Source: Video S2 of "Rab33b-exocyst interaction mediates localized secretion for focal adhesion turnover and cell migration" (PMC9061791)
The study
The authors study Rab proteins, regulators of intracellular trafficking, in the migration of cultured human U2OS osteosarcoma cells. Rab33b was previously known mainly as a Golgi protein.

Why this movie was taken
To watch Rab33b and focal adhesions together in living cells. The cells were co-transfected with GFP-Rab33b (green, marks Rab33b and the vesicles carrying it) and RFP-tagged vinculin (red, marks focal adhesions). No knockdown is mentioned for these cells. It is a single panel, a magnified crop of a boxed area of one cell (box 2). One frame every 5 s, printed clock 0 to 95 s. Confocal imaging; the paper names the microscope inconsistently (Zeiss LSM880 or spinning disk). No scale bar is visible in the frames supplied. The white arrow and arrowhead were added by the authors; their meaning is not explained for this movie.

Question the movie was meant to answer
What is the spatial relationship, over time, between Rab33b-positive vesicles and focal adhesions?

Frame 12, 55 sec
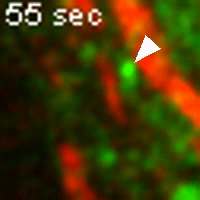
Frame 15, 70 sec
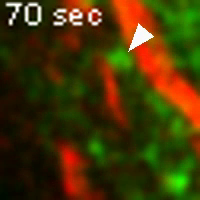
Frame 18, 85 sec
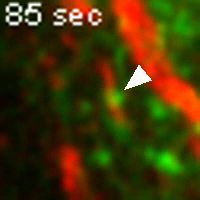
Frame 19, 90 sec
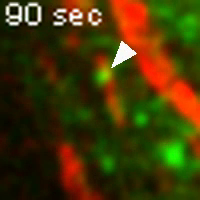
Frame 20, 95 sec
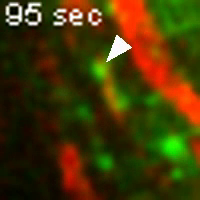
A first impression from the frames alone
Rab33b signal comes to line the thin adhesion and follow its curve in the last 10 s. Frames: at 75-80 s Rab33b is a compact, bright carrier at one end and the adhesion's shaft is almost pure vinculin. At 85 s a dimmer punctum overlaps the middle. At 90 s weak Rab33b overlaps the other half. At 95 s a continuous curved Rab33b band follows the vinculin between two puncta. Earlier overlaps were spots or a strand crossing the adhesion, and none followed its shape over this length. Inference: the carrier may have spread or tubulated along the adhesion, or Rab33b membrane may have been deposited there, since the loss of compact brightness at 85 s coincides with the first overlap. Several unresolved carriers, or a microtubule above the adhesion, would look the same. The movie ends before the band's fate is known.

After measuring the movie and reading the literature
Beaded vesicle string briefly overlaps a focal adhesion
In the last ten seconds Rab33b-marked spots overlap one thin adhesion, and in the single final frame two spots and a faint bridge cover most of its length, but whether this is a lining membrane or neighbouring vesicles cannot be resolved.

The tests this claim most needs cannot be run: no frame follows 95 s, and there is no fusion reporter, microtubule marker or raw channel. The claim rests on 1 of 20 frames, at one adhesion in one cell.

What is seen is that Rab33b moves onto a thin adhesion late in the movie. At 70-80 s its shaft carries little Rab33b while a bright carrier sits at one end. From 85 s the mean green along the vinculin ridge about doubles and then reaches 122 from below 50. Bleed-through is unlikely, as the shaft was equally red without green just before. The 85 and 90 s overlaps are spots in different places, with gaps; only 95 s is unbroken. So the progressive lining is not shown.

At 95 s the green image has two round spots and a dimmer bridge. The spots lie on opposite sides of the adhesion, and the whole string leans 30-39 degrees against 7-14 for vinculin. Simulated pure linings do not reach this tilt. However, a band exactly on the adhesion plus the two off-axis spots reproduces it. Bridge models on the adhesion, straight between spots, or a single bead fit nearly equally, with the bead slightly best. The bridge's course is therefore below resolution. My earlier argument that tilt disproves a lining holds only for a simple band.

The proposed spreading of one carrier is untested. Spot brightness falls at 85 s, but compact spots persist and signal rises again at 95 s, so membrane arrived or came into focus; variation and masking make this weak evidence. Similar strings occur in 14 of 20 frames, mostly away from this adhesion. Against chance, only 0.3% of displaced ridge copies in the last frame are equally continuous.

In the sister movie 1 of 15 frames has weak continuous overlap; the Exoc6 movie and sampled TIRF frames show puncta.

The source paper prints 85 and 95 s in Figure 4G, where the two spots and bridge are visible, and presents them as vesicles contacting adhesions. RAB6 carriers reaching adhesion-adjacent secretion sites are established. I favour neighbouring carriers overlapping the adhesion (about 70%), an ordinary case of the paper's own finding. A short strand along the adhesion remains possible (about 20%, of which I give 10% to a true lining). Fast TIRF with fusion and microtubule markers would decide.

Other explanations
(1) A short Rab33b tubule or strand joins the spots on or over the adhesion, about 20%. For: a band on the vinculin ridge plus two spots fits as well as a straight bridge overall and better in the middle rows (10.23 v 11.05). Against: one frame; a bead fits slightly better (9.51). That it arose by one carrier spreading is weaker still: the arrowed spot is compact at 85 and 90 s, and 10-px sums run 43k (80 s), 25k+12k, 25k+10k, then 30k+21k at 95 s excluding the bridge, so signal rises and must arrive or come into focus. The sums vary about 33k-47k beforehand and pixels are masked, so the budget is weak either way.
(2) Fusion or deposition on the adhesion, about 5%: compact brightness drops at 85 s, but spots persist and there is no fusion reporter. Untested.
(3) Carriers on a microtubule above the adhesion: a possible cause of either reading; no marker, untested.
(4) Bleed-through, drift or channel misregistration, about 5%: dark shaft at 70-80 s is against it; no fixed fiducials exist to measure channel registration.

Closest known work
Nearest: PMC9061791 (source, opened): same frames; reports vesicle contact and prints the 95 s frame, does not describe the bridge. PMC6605799 (opened by passages): RAB6 carriers travel on direct tracks to adhesions and secrete at hotspots juxtaposed to them; different Rab, with TIRF and cargo-release evidence. PMC6070338 (opened by passages): Rab6 carriers delivered to adhesions. PMC12671483 (opened by passages): distance of integrin exocytosis to adhesions. PMC7710357: abstract only. Left as new: only a one-frame, unresolved bridge of Rab33b signal over one adhesion.

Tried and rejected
My first argument, that the tilt alone refutes a lining, was tested with simulations and partly withdrawn: it excludes a pure band but not a band plus off-axis spots. Also tried: ridge kymograph, displaced-copy control and intensity budget, two- v three-spot fits, free string search and mmc2 ridge measure. A check failed on a missing library. Not possible: raw separate channels, later frames, fusion reporter, microtubule marker, sub-second sampling.

